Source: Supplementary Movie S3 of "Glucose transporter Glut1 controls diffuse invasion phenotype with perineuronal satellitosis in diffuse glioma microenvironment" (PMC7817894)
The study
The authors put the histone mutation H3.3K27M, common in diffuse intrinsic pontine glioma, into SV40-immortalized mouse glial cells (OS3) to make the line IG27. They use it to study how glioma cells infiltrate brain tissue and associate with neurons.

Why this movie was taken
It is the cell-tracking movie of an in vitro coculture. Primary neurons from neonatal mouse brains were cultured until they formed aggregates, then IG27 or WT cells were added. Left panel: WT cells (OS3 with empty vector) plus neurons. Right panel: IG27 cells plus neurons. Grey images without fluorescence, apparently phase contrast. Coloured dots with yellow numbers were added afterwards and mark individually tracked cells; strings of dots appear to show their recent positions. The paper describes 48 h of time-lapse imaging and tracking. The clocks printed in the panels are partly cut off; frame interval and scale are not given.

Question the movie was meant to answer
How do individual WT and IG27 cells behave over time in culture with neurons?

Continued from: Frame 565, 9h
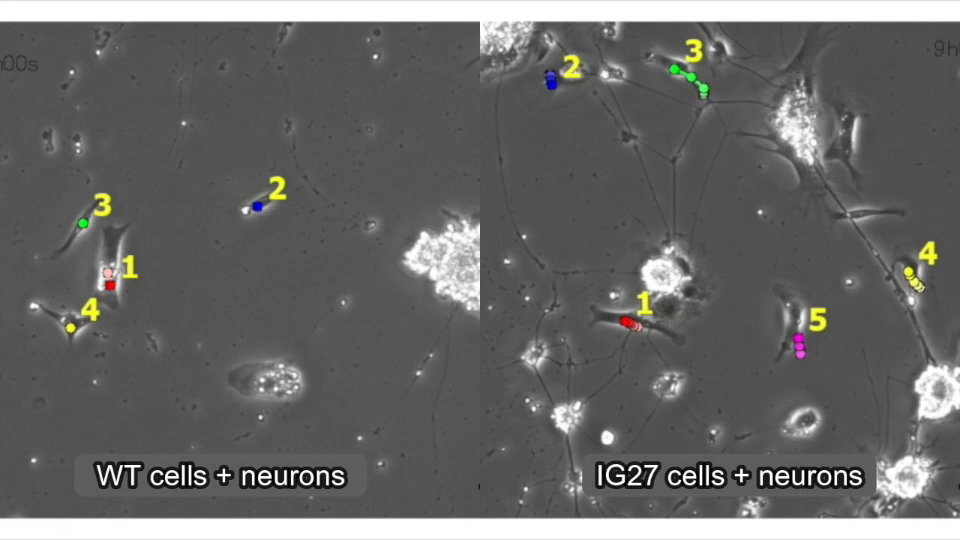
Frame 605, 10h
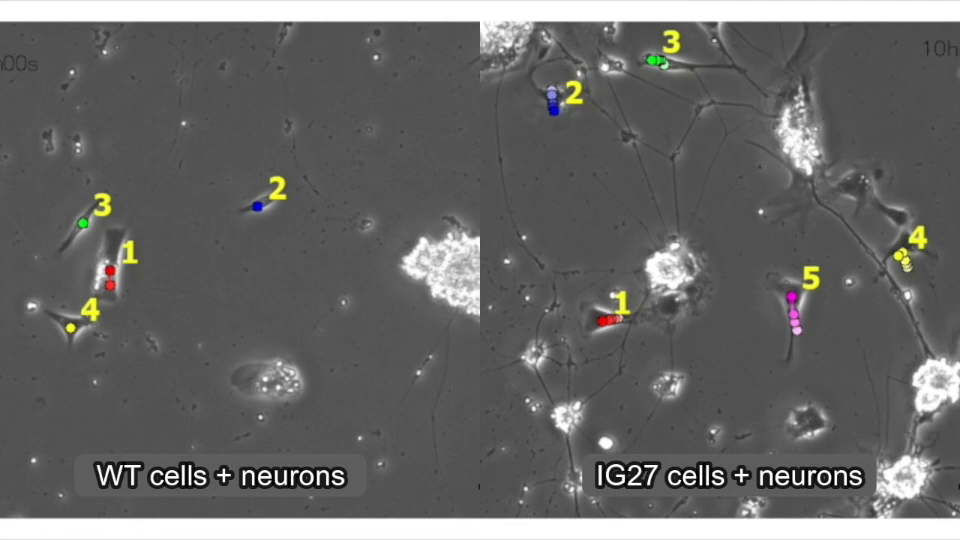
Traction at a newly established front now carries IG27 cell 5: its body moves steadily behind the broadened upper end and draws its rear into a thin tail, supporting my guess that this front had gripped. Cell 1 crawls away from its aggregate as its long process beneath it retracts, while lamellae around that aggregate spread wider. Cell 3's burst soon fades, and cell 2 again moves away from the large aggregate.

Cell 4 continues up beside the cable, then turns slightly toward it late. The untracked spindle lets go of the cable, compacts, then sends a process toward the flat cell by the upper aggregate, another brief engagement. That flat cell contracts rapidly down the flank, then respreads with ruffles toward the cable's root. The cable's upper stretch bends as this happens, perhaps under the cell's traction, though lost neurite tension could also explain it. The cell below cell 5 flattens.

WT cell 1 steps back late, reversing an earlier move; WT cells 2–4 hold position.

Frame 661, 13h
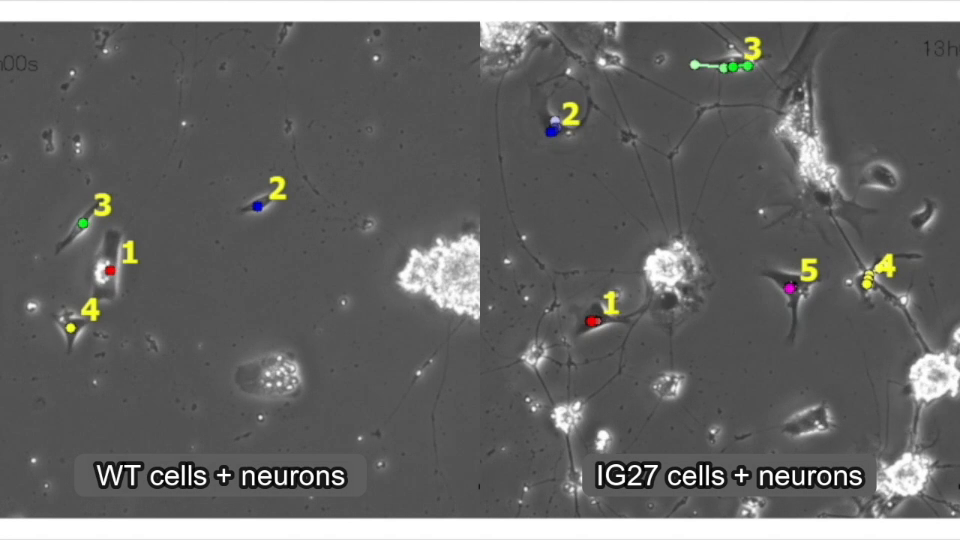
IG27 cell 4 crosses the neuronal cable a second time, so its run beside the cable was not a commitment to the upper aggregate. A new protrusion appears on the far side before the body arrives, and the body then follows in small steps while a long rear process stretches out behind. The new front is probably pulling it across.

The upper aggregate elongates and slides toward the cable, mostly later in the interval, and the bent cable straightens. Neurite tension, perhaps with cell 4's traction, could pull it. The flat cell on its flank also lets go around then, consistent with its grip having bent the cable. That cell and the untracked spindle end up separate and compact.

Cell 3's fading burst was only a pause: it crawls toward the upper aggregate, fastest midway, then slows. Cell 5 stalls as its front splits sideways into three competing processes. Cell 2 creeps away from the large aggregate and opens into a ring, its thick body on one side and a thin rim enclosing bare substrate. Cell 1 also creeps away from its aggregate.

WT cells hold position, though cell 4 draws in its processes late.

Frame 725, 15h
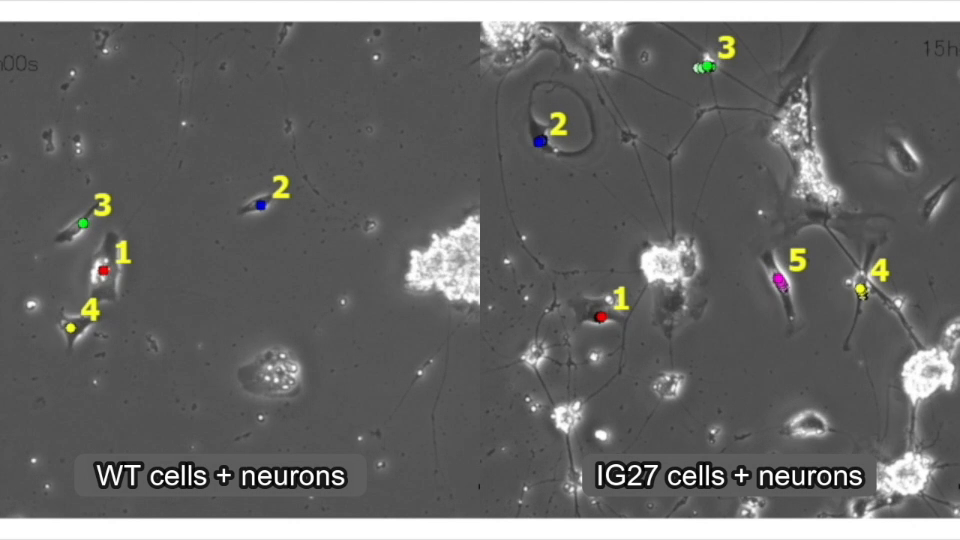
Opposed fronts stall IG27 cell 4 astride the cable. Its body first creeps on away from the neurites, then stops and slips slightly back, while one process lengthens on the new side and another stays extended on the old. The two ends probably pull against each other, so calling its second crossing complete was premature.

Cell 3 gives up crawling. It contracts quickly away from the upper aggregate, spreads briefly, then becomes a compact, phase-bright, lumpy body beside the neurite and only jiggles there. It has probably lost most of its grip; its shifting outline resembles blebbing more than the smooth sphere of mitosis, and failing health is possible. Cell 5 settles its three-way contest: its sideways process shrinks, regrows and finally withdraws, leaving a spindle whose body starts toward the upper end late. Cell 2's ring widens as the cell steps away from the large aggregate. Cell 1 edges back toward its aggregate, where the lower of the two cells that appeared after the probable division spreads a broad sheet.

The freed flat cell spreads ruffles, then narrows into a spindle. WT cells 1 and 2 shift slightly; 3 and 4 stay put.

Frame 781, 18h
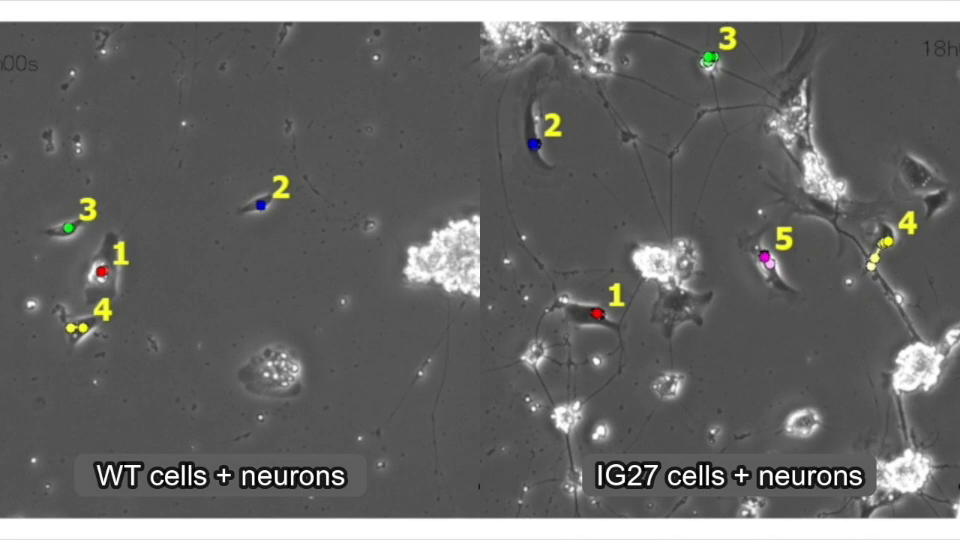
IG27 cell 4 breaks its stalemate at the cable in favour of its original side: the body crosses back in even steps, then slows. The long opposite process stays extended during most of the crossing and disappears only late, so traction from the front, rather than loss of the rear, probably drives the move. The cable's upper stretch kinks at about that time, while the aggregate at its lower end creeps closer. Shortening between its ends, or a changed pull from cell 4, could leave the cable slack.

Cell 5 follows its upper end and draws in its tail, then stalls as that end splays and the lower end broadens again. Cell 2's ring closes midway: the thin rim is drawn in and the cell becomes a narrow crescent, so the ring was its own edge. Cell 1 stretches into a spindle. Cell 3 remains a compact, phase-bright body that keeps changing outline without travelling. The flat cell below the middle aggregate sprouts pointed processes, and two untracked cells meet near the upper aggregate.

WT cell 3 steps midway, WT cell 4 steps late, and 1 and 2 hold.

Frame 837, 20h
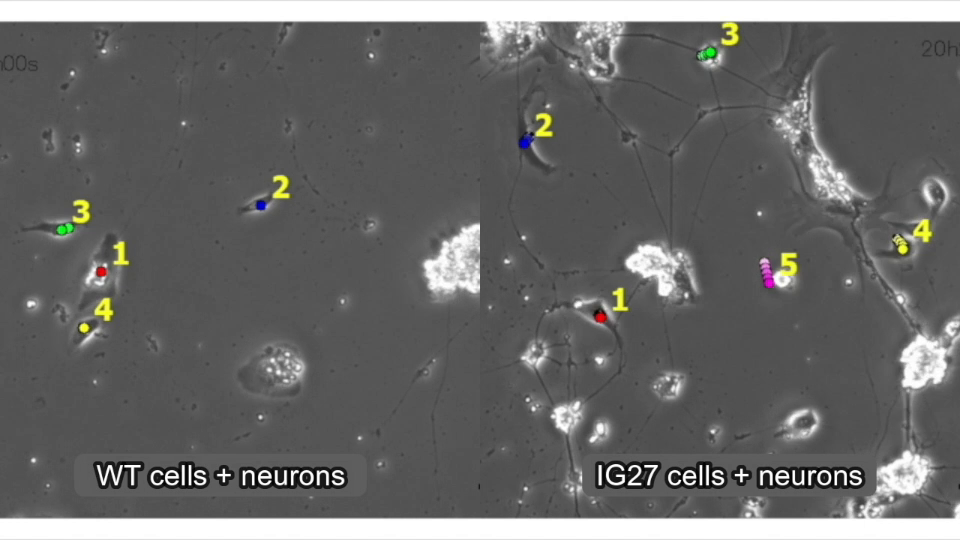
IG27 cell 5 gives up its polarity contest by letting go of the substrate. Its lower process thins to a strand as the body compacts and creeps down in small steps; then, between about 19 and 20 h, the strand disappears and the cell becomes round and phase-bright. Such rounding often precedes mitosis, but loss of adhesion or early death could look the same, and no daughters are visible.

Cell 4 continues away from the cable, then turns slightly as thin processes spread, one curving back toward the neurites. The two untracked cells nearby press together into one long, curved outline and then part: the larger compacts into a bright body, while the other becomes a dark spindle lying between it and cell 4. The flat cell below the middle aggregate withdraws its pointed processes within about 20 min, and the aggregate bulges where it lay. Cell 1's body tapers and cell 2 edges sideways. Cell 3 stays rounded and phase-bright, its outline changing from image to image.

WT cell 3 steps late behind a lengthening process; the others hold position. The large WT aggregate draws gradually away, perhaps pulled by neurites out of view.

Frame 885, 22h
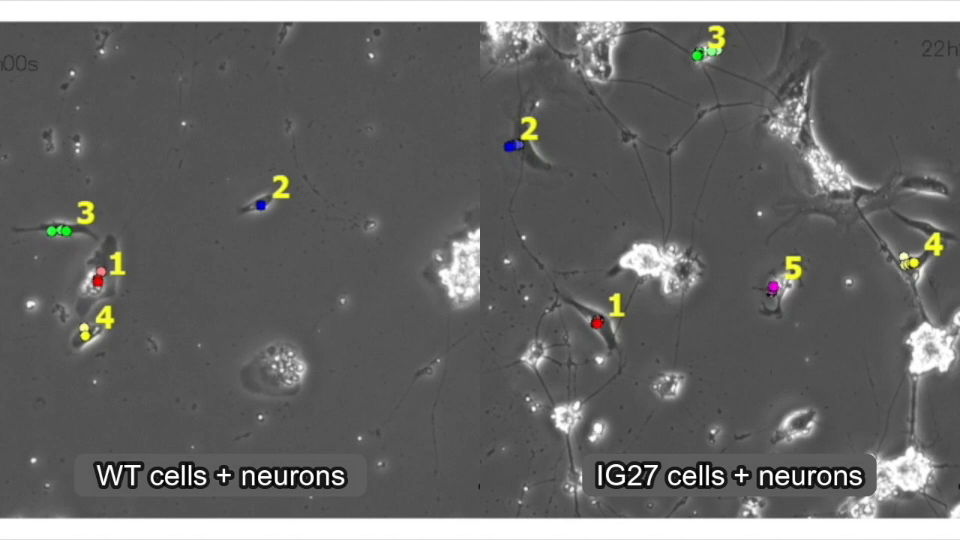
IG27 cell 5 regains its grip on the substrate. It stays round and phase-bright for most of the interval, then late on quickly spreads thin, ragged lamellae, first on its lower side. Early death is now unlikely; respreading fits transient detachment or mitosis, but I cannot resolve two daughters.

Cell 4 keeps extending its curved process onto the cable and moves down beside it in small steps, then stops and turns slightly outward, possibly held by adhesion to the neurites. The two untracked cells move farther apart: the bright one flattens beside the upper aggregate and the dark spindle sends a long process back toward it. Flat, fingered lamellae fan out from the upper aggregate's base while the aggregate at the cable's lower end creeps nearer, consistent with continued neurite tension.

The flat cell against the middle aggregate retracts early, leaving short spikes. Cell 1 becomes more spindle-shaped. Cell 3 respreads for about an hour and a half, then rounds up again, so it was alive but poorly anchored. Cell 2's crescent opens into a wider arc.

WT cell 3 elongates until its tip reaches cell 1, and steps late; 1 and 4 shift slightly, while 2 holds.

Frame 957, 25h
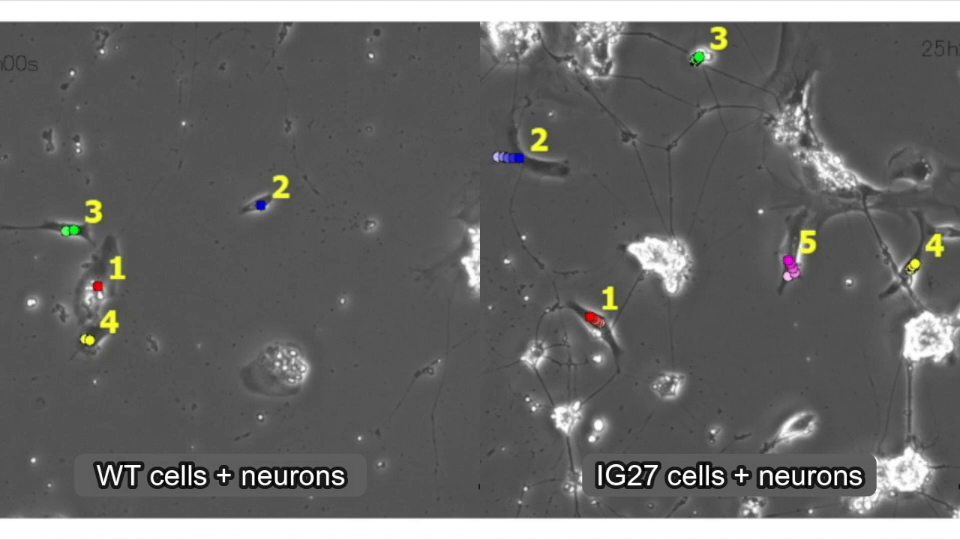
IG27 cell 5 completes its recovery from rounding by rebuilding a polarized, two-ended shape. Its ragged lamellae first gather into a lower tail, then an upper process grows toward the flat sheet at the upper aggregate's base, and the body shifts sideways before turning upward behind it. The tip now meets or overlaps that sheet, but this does not show attachment. Only one cell emerges, so the rounding was probably a transient loss of grip rather than a completed division.

Cell 2 widens its arc, then gathers its body into the lower limb, which straightens and thickens. Cell 4 stays beside the cable as a spindle whose lower end crosses it, probably held by opposed adhesions. Cell 1 inches along its axis late. Cell 3 stays rounded and phase-bright, rocking on the spot.

The middle aggregate's lobes close early into one mass, and the cable's lower aggregate creeps nearer, consistent with continued cohesion and neurite tension. An untracked spindle near the upper aggregate rounds and spreads.

WT cell 3 keeps its tip on cell 1 while trailing a long process, and cells 1 and 4 come into contact, so three WT cells now touch end to end. Cell 2 holds. The large WT aggregate keeps withdrawing.

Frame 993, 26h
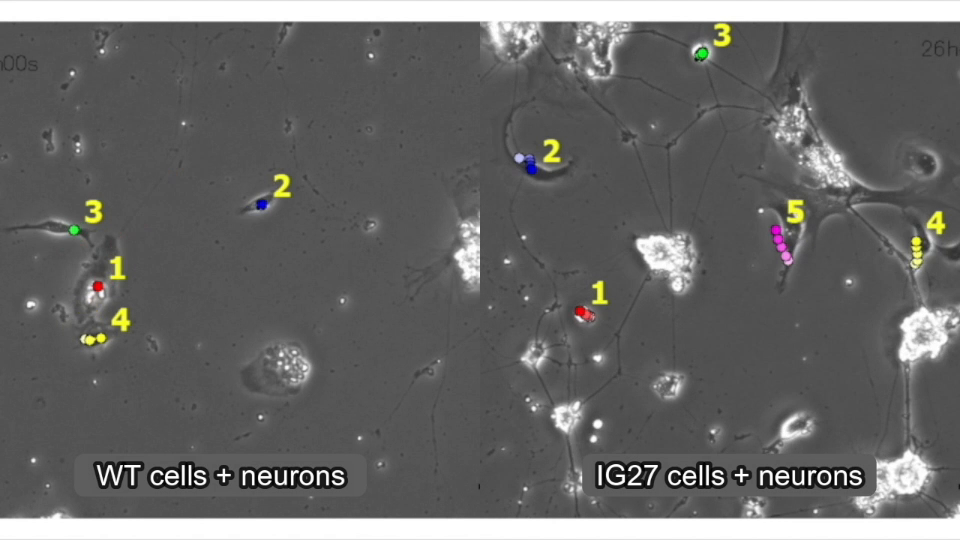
IG27 cell 1 abruptly releases its spread-out grip: within about 20 min, early in the interval, its spindle contracts into a compact, phase-bright body and stays rounded. As with cell 5 earlier, rounding before mitosis, loss of adhesion or early death could explain this, and no daughters are visible.

Cell 5 recovers directional movement, crawling in even steps toward the flat sheet at the upper aggregate's base while trailing a thin tail. The sheet overlaps its front, so I cannot tell whether adhesion between the cells helps pull it. Cell 4 withdraws the end crossing the cable and creeps beside it toward the upper aggregate, so its apparent anchorage was temporary and the cable again looks like a guide. Cell 2 bends back into a crescent with a thin rim, its body following late. Cell 3 remains rounded and phase-bright beside its neurite.

WT cell 4 steps sideways late, its edge still against cell 1; the others hold position. The large WT aggregate moves partly back into view with a branched process extending from it, so its withdrawal was reversible.

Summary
Flat glial cells crawl by protrusion, adhesion and rear release over a scaffold of neuronal aggregates joined by neurites. Times here follow the IG27 clock. IG27 cells repeatedly reset their fronts and met neurons only temporarily. Cell 4 left the cable junction and returned to it between −8 and −1 h, reached the cable again at 4 h and crossed it by 6 h. It recrossed by 13 h, stalled astride the cable at 15 h, moved back by 18 h and crept alongside it at 26 h. Cell 3 followed strands, then from about 14 h was mostly a rounded, poorly anchored body. Cell 5 alternated bursts with stalls, rounded at about 20 h, then respread as one cell. Cell 1 rounded just before 26 h. A flat untracked cell on the middle aggregate rounded at 3 h, and two cells lay there by 6 h, probably after a division. WT cells reshaped their processes but mostly stayed put; cell 1 contracted, respread and moved, and cells 1, 3 and 4 ended in contact. The cable lengthened until about 5 h as its lower aggregate slid away, then shortened as it returned, probably under neurite tension.

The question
Mostly yes for movement. The paper's uncropped movies of these fields show 30 min per WT image and 20 min per IG27 image, so the tracks span about 52 h for WT and 35 h for IG27. Per hour, even the least motile IG27 cell (1) covered about twice the path of the most motile WT cell (1), and the group medians differ about sixfold. Playing the panels together understates this. Yet IG27 paths doubled back: cell 3 finished near its start, and WT cell 1's net displacement, over the longer time, rivals that of IG27 cells. The contrast is therefore restless movement and contact (cell 4 at −2, 4, 15 and 26 h), not distance gained. With four and five cells, one field each and more neurites in the IG27 field, the movie cannot assign this to H3.3K27M or show attraction to neurons.

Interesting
First, IG27 cells stall when two ends oppose each other and travel once one wins (cell 5 at −3 to −2 h; cell 4 at 15 to 18 h). Unstable polarity may limit net spread. I am fairly confident of the pattern, but not of its cause; imaging actin and adhesions while inhibiting Rac or myosin II would test it.

Second, cell 4 keeps returning to one cable, as if it both guides and releases cells. Chance re-encounter remains possible, so confidence is low to moderate. Tracking many cells on patterned neurite lines against matched inert lines, while blocking adhesion molecules, would help.

Third, flat untracked cells spread from aggregates and retract (3, 15 and 26 h), and one probably divided against an aggregate. If they are IG27, aggregates may be growth sites; another movie of this paper is captioned as IG27 cells accumulating and dividing around a neuronal aggregate. They could equally be primary glia. I am confident of the spreading, moderately so of the division, and unsure of identity. Labelled IG27 cells with a nuclear marker and GFAP staining would separate these.

